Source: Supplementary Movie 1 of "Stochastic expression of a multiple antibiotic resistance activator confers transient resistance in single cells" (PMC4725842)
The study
The authors use time-lapse microscopy of single Escherichia coli cells to study MarA, a regulator that activates many antibiotic resistance genes, when it has not been induced, and its relation to antibiotic treatment.

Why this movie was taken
It is the basic recording of the MarA reporter without carbenicillin. The cells are E. coli MG1655 carrying a plasmid (PmarA-cfp) in which a modified marRAB promoter drives cyan fluorescent protein. The promoter keeps its MarA binding site but its MarR sites are inactivated; the chromosomal marRAB copy is unchanged. The CFP has a degradation tag to shorten its half-life. Cyan shows CFP level, read as MarA level; the cells are also seen in a grey image (probably phase contrast, not stated). Cells sit on an agarose pad of minimal medium with kanamycin, at 32 °C, 100× objective. Single panel, one image every 10 min; the printed clock runs from 10 to 350 min. No scale bar.

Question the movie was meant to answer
What does the MarA reporter signal look like in individual, genetically identical cells, and how does it behave over time?

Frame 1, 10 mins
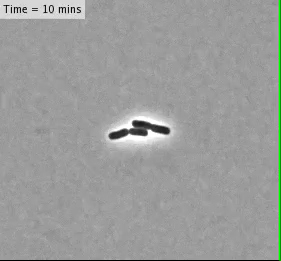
These Escherichia coli cells carry the marRAB operon, whose two main regulators oppose each other: MarR represses the promoter, while MarA binds its own site there and activates it, along with many genes for drug efflux and reduced uptake. In other work, inducers such as salicylate release MarR; here no inducer is added, so chromosomal MarA should stay low, set by occasional leaky transcription and positive feedback. The plasmid promoter has lost MarR control but keeps the MarA site, so CFP output should follow MarA activity, although the related activators SoxS and Rob can bind the same kind of site. The degradation tag lets CFP fall as well as rise, instead of being removed only by dilution through growth. Kanamycin probably just selects for the plasmid. The experiment asks whether genetically identical cells differ in this basal activity, and whether differences persist or fluctuate.

The microcolony now consists of four short rods in two end-to-end pairs, each narrowed sharply at its junction, so each pair has probably just divided or is finishing septation. They may all descend from one founder, which would make them close kin. The cells look intact and evenly dense, and none shows clear CFP above the grey image, consistent with low reporter expression, though weak signal could fall below the display threshold.

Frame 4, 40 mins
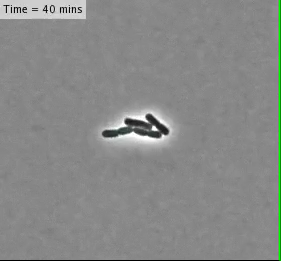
The cells are growing and already entering another round of division while CFP starts to accumulate unevenly between them. Each rod has lengthened by roughly half in 30 min. Both lower sisters now have deep midcell constrictions, where FtsZ-directed septum synthesis is presumably under way, and the outer upper cell is beginning to narrow. The upper sisters have pivoted apart, so that division is complete.

Faint CFP appeared by 30 min in the outer lower cell and by 40 min in its sister too, while the upper pair remains without clear signal. This fits a small rise in MarA activity shared within one lineage, perhaps through inherited MarA, but plasmid copy number or general expression noise could also explain it. CFP looks strongest in the inner half of the outer lower cell. Because soluble CFP should mix within seconds, a true difference would suggest the septum has closed, although that half's paler grey image may exaggerate it.

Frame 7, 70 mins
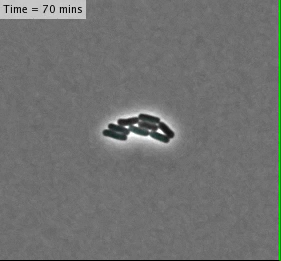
All four cells complete division by 50 min, about 40 min after the previous round, and the eight daughters then elongate without clear new constrictions. This near-synchrony fits recent shared ancestry, and the pace shows that low-level reporter expression is not visibly slowing growth. The outer lower daughters swing and slide side by side as their new poles separate, while the upper outer pair bends apart at its junction.

CFP now marks all four granddaughters of the lower pair. The outermost cell, dimmer than its sister at 50 min, holds its level while the sister loses about half of its weak signal, so their order has reversed by 70 min. Three upper cells still lack clear CFP, but the topmost begins to rise from zero at 60–70 min while its sister stays at zero. The colony average barely changes from 50 to 70 min, so these are shifts between cells rather than a shared rise. Reporter state thus largely follows lineage, probably through inherited MarA, CFP or plasmids, with bursts of transcription or uneven plasmid partitioning possibly separating sisters.

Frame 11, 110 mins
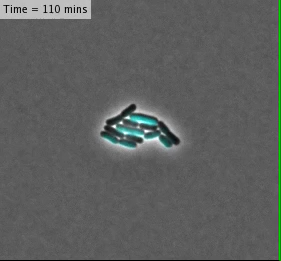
MarA reporter activity now rises across much of the colony, but so unevenly that close relatives diverge strongly. The average CFP climbs about sevenfold between 70 and 110 min. The topmost cell, barely labelled at 70 min, becomes the brightest through successive frames while its sister stays dark; the inner lower cell brightens markedly too, and the outermost lower cell and the far lower cell brighten less. Kin descended from dim ancestors may simply be spreading out toward the usual range of expression, or recovering from conditions before the pad. A burst of marRAB expression with MarA feedback could drive the strongest rises; uneven plasmid number or expression noise remain possible. Meanwhile one outer lower sister loses its remaining faint CFP by 90 min. Its labelled relatives brighten over the same frames, so display scaling cannot explain that loss.

Three cells divide by 100 min and a fourth by 110 min, giving twelve cells. New sisters match: dark mothers give dark daughters, labelled mothers labelled ones, as expected from inherited contents. My earlier view that state largely follows lineage therefore holds only briefly, since sisters can separate within one cycle. The two brightest cells remain undivided and have lengthened by only about 35–45% since 70 min, against roughly 55–80% in their relatives. Two dark cells are undivided too, one deeply constricted, but both have kept elongating faster.

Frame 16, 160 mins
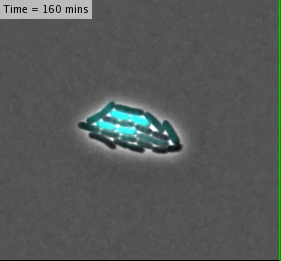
MarA reporter activity now moves in opposite directions in different relatives, so basal expression rises and falls within roughly a cell cycle. The colony average, still climbing at 110 min, levels off by about 140 min, so gains and losses now roughly balance. The two brightest cells, from opposite founding pairs, brighten further and divide by about 140 and 150 min. All four daughters inherit strong CFP; their signal reaches the top of the display range, so further rises would be hidden. Several dark cells along the upper and right edges gain CFP by 160 min, whereas two labelled lower-edge cells lose well over half of their signal between 140 and 160 min. Because these changes coincide, display scaling alone cannot explain the losses, which are faster than growth dilution would give. That supports real CFP decline by proteolysis and dilution after promoter activity drops. MarA feedback may amplify rises, but plasmid-number noise still fits.

The two bright cells were the last of the eight-cell generation to divide, after roughly 80–100 min against 50–70 min in their relatives, and they had already elongated more slowly. High MarA could be costly, but slow growth from another cause would also let CFP accumulate by diluting it less, and two cells cannot separate these. Growth otherwise continues, reaching about twenty cells.

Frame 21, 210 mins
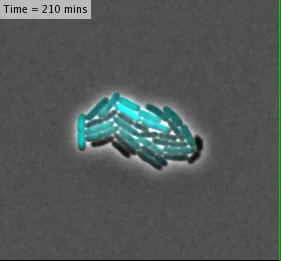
MarA reporter activity keeps changing hands: the lower pair of brightest sisters loses at least a third of its CFP between 160 and 180 min and then holds an intermediate level, while the upper pair stays bright longer, and by 210 min one of those sisters is fading. The colony average hardly moves meanwhile. That early drop is larger than growth dilution alone would give in 20 min, and because the starting signal was saturating the display it is a minimum, so proteolysis of tagged CFP after promoter activity falls is the likely cause. A dim cell at the colony's blunt end brightens steadily to become one of the strongest, and appears to divide by 210 min with both halves bright. The daughters of the top-edge cell also gain CFP.

Some lineages hold a low state: the dark cell at the pointed tip and another on the lower edge both divide, still without clear CFP. Their growth in kanamycin argues against plasmid loss, although residual resistance enzyme could sustain them briefly. Growth of the roughly 35–40 packed cells now bends their rows into a chevron and swings the bright end cell crosswise, probably through mutual pushing and friction with the pad.

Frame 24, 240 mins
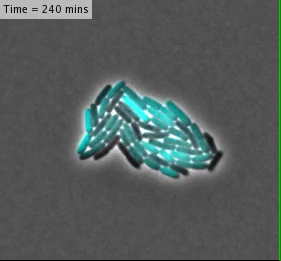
MarA reporter activity keeps shifting from cell to cell, while more of the colony settles at an intermediate CFP level. The brightest upper cell stays strong and elongates without visible septation, whereas its end-to-end bright neighbour fades steadily and appears to divide into two moderately labelled daughters. Division alone should not lower CFP concentration, so reduced synthesis with continuing proteolysis and growth dilution is more likely. A cell on the outer edge near the chevron's peak also darkens, while interior cells toward the pointed tip brighten. On the lower edge, two adjacent dim cells, probably close relatives, diverge: one gains CFP as the other darkens, which points to cell-specific noise rather than a shared local environment.

The dark cells at the tip and lower edge lengthen but stay unlabelled. Their continued growth further supports low promoter activity over plasmid loss, without proving it. The blunt-end daughters remain similarly bright after division. Growth sharpens the chevron as the two arms push apart.

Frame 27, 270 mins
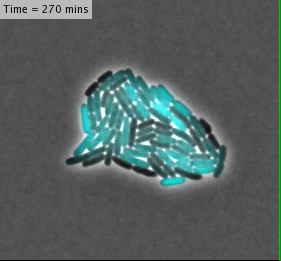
MarA reporter activity rises in a long-silent lineage while the strongest expresser loses its high state. The unlabelled cell at the pointed tip gains faint CFP from 250 min and has divided by 270 min into two dim, similarly labelled daughters. This argues strongly against plasmid loss there and suggests its promoter was only quiet. The brightest upper cell holds its CFP through 260 min, then appears as two much dimmer daughters at 270 min. Division shares CFP without diluting it, so lower synthesis with rapid proteolysis is likely. Meanwhile a cell farther along the same arm brightens and divides into two bright daughters.

Other dark lineages, near the chevron's peak, on the lower edge and beside the tip, divide and stay dark, so low states can outlast division. The darkest cells lie at the edge, though glow from neighbours may lift the apparent CFP of interior cells. Continued growth turns the packed interior cells and begins to fill the chevron's notch.

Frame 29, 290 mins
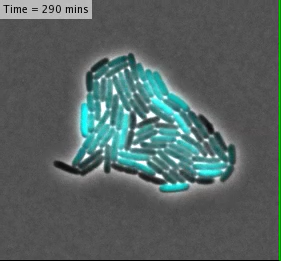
MarA reporter activity is switching on in several long-silent cells, and recent sisters separate as it does. The dark pair beside the pointed tip diverges: one gains faint CFP by 290 min while the other stays unlabelled. In the dark pair at the colony's upper end, CFP appears weakly too, more in one sister. These plasmids therefore seem present but quiet, with bursts of transcription or copy-number differences setting when each sister rises.

Falls continue alongside. An end-to-end pair in the upper arm dims, mostly by 280 min, consistent with proteolysis outpacing new synthesis. A faintly labelled lower-edge cell divides by 280 min, and its outer daughter swings outward and loses its remaining CFP.

Two strongly labelled edge cells stay bright and elongate, one brightening further, so edge position does not dictate silence, qualifying my earlier remark. Inside the colony, one cell brightens directly against a dark neighbour that divides into two dark daughters, again favouring cell-specific noise over a shared environment.

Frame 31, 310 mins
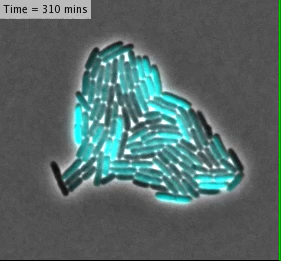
MarA reporter activity now rises across a whole neighbourhood while other cells stay silent or fall. The cluster along the upper arm's outer edge, labelled at intermediate levels at 290 min, becomes one of the brightest patches by 310 min, and the adjoining edge cell brightens with it. If these neighbours are close kin, inherited MarA or plasmid number could have primed them together; a shared local condition is also possible. The dark pair at the upper end keeps gaining CFP, now in both sisters, so the earlier difference was partly one of timing.

At the pointed tip, the two daughters that matched at 270 min have split: one brightens as the other nearly loses its signal. Opposite changes in sisters argue against display scaling and favour cell-specific synthesis and decay.

The bright cell on the outer edge divides into two equally bright daughters, and the bright lower-edge cell is constricting at midcell, so high CFP does not block septation. The unlabelled outward-swung cell stays dark and undivided.

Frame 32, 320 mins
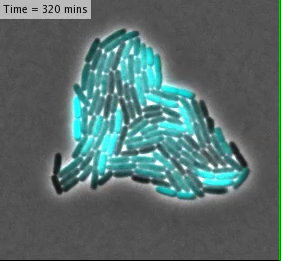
MarA reporter states persist through several divisions in this interval, in both silent and active cells. The unlabelled outward-swung cell finally divides, and its two daughters bend apart at the new poles, both still dark. The constricted dark cell on the edge toward the pointed tip also separates into two dark daughters. Long silence therefore does not stop septation, and both sisters probably inherit little MarA or CFP.

Two strongly labelled cells beside the bright upper-arm cluster also divide or nearly finish septation, with similar CFP in both halves. By contrast, the bright lower-edge cell produces two equally dimmer daughters, down by about a tenth in 10 min and continuing a slow decline that began before it divided, while the bright outer-edge pair stays intense. Division cannot itself explain that loss, and the colony average rises slightly in the same step, so a focus change is unlikely; synthesis in that lineage probably fell while proteolysis continued. An interior pair below the cluster fades as several lower-left neighbours brighten, so low and high states continue to coexist over short distances.

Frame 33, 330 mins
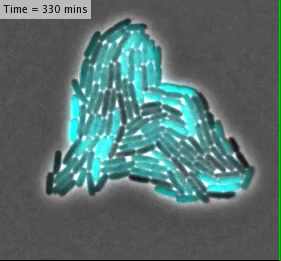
MarA reporter activity passes its local peak in the upper-arm cluster, while high and low states persist elsewhere. The outermost cells of that bright patch lose more than a quarter of their CFP within 10 min, as a long cell just inside it brightens and the outer-edge pair, the lower-left group and the bright row near the pointed tip stay intense. The colony average is unchanged, so general dimming is unlikely, and the drop is steeper than growth dilution alone would give. Falling promoter activity with continued proteolysis of tagged CFP is therefore probable.

A long dark cell on the edge near the opposite arm's end now divides into two dark daughters. This is the pointed-tip daughter that lost its CFP after 270 min; its sister beside it remains at an intermediate level, so two cells born alike keep opposite states into the next generation. The earlier outward-swung sisters slide partly past each other with very little CFP, although a trace now shows in both. A dim lower-edge cell beside bright neighbours also darkens further. Low expression thus continues to survive growth and division, probably because sisters inherit little MarA to drive feedback.

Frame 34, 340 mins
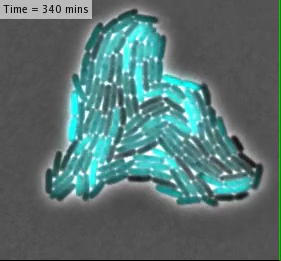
MarA reporter activity is now falling in several separate groups while others rise to replace it. The outer flank of the upper-arm cluster dims for a second interval, to roughly half its 320 min level, so its decline is more than single-frame flicker; two long cells just inside it stay strong. The inner neighbours of the bright outer-edge pair near the notch also fade, as do some of the lower-left bright cells and the bright row near the pointed tip. The labelled tip cell, dark until after 250 min and at its highest from 310 to 330 min, loses most of its CFP in one step. Reduced synthesis with continuing proteolysis is likely. General dimming is not, because the colony average does not change: the cells lining the concave lower edge gain CFP, as do some upper-arm interior cells.

The outward-swung sisters, silent since their mother was born, now carry weak but clear CFP in both. Sisters that stayed dark together have begun to rise together, as if they inherited similar contents or share a local condition. A long dark cell on the lower edge has divided into two daughters, both still nearly without CFP, again showing low expression passing through division.

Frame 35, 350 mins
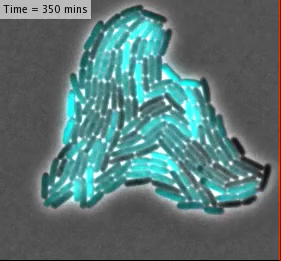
MarA reporter activity is still moving in opposite directions in individual cells when the recording ends, although the colony as a whole holds a steady average. The lower-left interior cells fade further, as do the labelled cells near the pointed tip, and the tip's outermost cell loses almost all its CFP. Its lineage was dark until after 250 min, labelled through 330 min and nearly dark again by 350 min, a complete pulse in about 100 min with one division inside it. Meanwhile the cluster lining the concave lower edge brightens for a second interval, directly beside an edge cell that stays dark, and the outward-swung sisters keep gaining CFP. These opposite changes favour local differences in CFP synthesis against steady proteolysis.

High states also persist: the bright left-edge sisters and the outer-edge pair near the notch stay intense as growth bends each pair at its junction, while a dark cell below the left-edge pair appears to have divided into two dark daughters.

Across the movie, uninduced kin thus vary widely, with levels inherited briefly yet changing within about a cell cycle, while the colony average stays within a narrow band after about 140 min. MarA feedback probably contributes, but without a second reporter, plasmid-number and general expression noise remain possible.

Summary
In E. coli, MarA activates its own promoter and many resistance genes, while MarR normally represses that promoter. The reporter plasmid escapes MarR, so its degradation-tagged CFP should follow basal MarA activity, although SoxS, Rob, plasmid number and general expression noise may also contribute. Four cells without clear CFP at 10 min grew into a packed colony of roughly 160–170 by 350 min, its area doubling about every hour. Faint CFP appeared in one founding pair by 30–40 min. The colony average then climbed, mostly between 70 and 140 min, and afterwards stayed within a narrow band, drifting up by about a quarter by 320 min. Individual cells did not hold still beneath it. By 110 min two cells from opposite pairs were strongly labelled while close relatives stayed dark. The lower bright sisters faded between 160 and 180 min as other cells rose. Some dark lineages divided repeatedly without clear CFP, but others switched on from 250 min, arguing against plasmid loss in those cells. One pointed-tip lineage completed a pulse, dark until after 250 min, labelled through 330 min and nearly dark again at 350 min. A cluster in the upper arm brightened by 310 min and its outer flank fell to about half by 340 min while the average held. Falls often outpaced growth dilution, so intermittent synthesis balanced by proteolysis and dilution is the likely basis.

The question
Closely related, presumably genetically identical cells show widely different reporter signals, and each cell's signal fluctuates while the colony average stays nearly constant. The spread is clear at 110, 270, 320 and 350 min; relative to the mean it narrows from about 140 min onward, though glow between packed cells contributes. New sisters usually start alike, but can diverge within about one cell cycle, as at the pointed tip between 270 and 310 min; low or high states can also outlast division. Modelling predicted stochastic MarA pulses in the uninduced native network (PMC3784492), but there MarR repression shapes the pulses; this reporter lacks MarR sites, so its fluctuations show MarA-dependent or general noise more directly than MarR dynamics at its own promoter. The movie answers the descriptive question clearly but only semi-quantitatively, because weak signal may fall below the display and the brightest cells saturate it. It only partly answers for MarA itself, because no second reporter separates MarA activity from plasmid or general expression noise.

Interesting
First, strongly labelled cells seem to grow and divide slowly. The two brightest early cells elongated less than all six relatives and divided last. Later, the brightest upper cell and the bright outer-edge cell each took about 100–110 min to divide, against roughly 40–75 min for several dark edge cells. Raised MarA-family regulators can impair growth (review, PMC7216687), but slow growth could instead let CFP accumulate. Confidence is low to moderate, with few hand-picked cells. Tracking elongation against CFP in every cell, with a marA deletion and a constitutive reporter, would test this.

Second, the colony starts dark and reaches its steady average by about 140 min. The founders may be kin of one dim ancestor whose descendants spread back to the usual range, or cells recovering from conditions before the pad. Confidence is moderate for the rise, which is too uneven to be a display change alone, and low for the cause. Many colonies started from founders of known CFP and growth history would tell them apart.

Third, dark sisters can stay silent together and then rise together, at the upper end from 290 min and in the outward-swung pair from 330 min, although the tip sisters diverged. Inherited MarA or plasmid content may prime delayed co-activation, or neighbours may share a condition. Confidence is low to moderate; compare sisters with random neighbours using a chromosomal two-colour reporter, with and without marA.

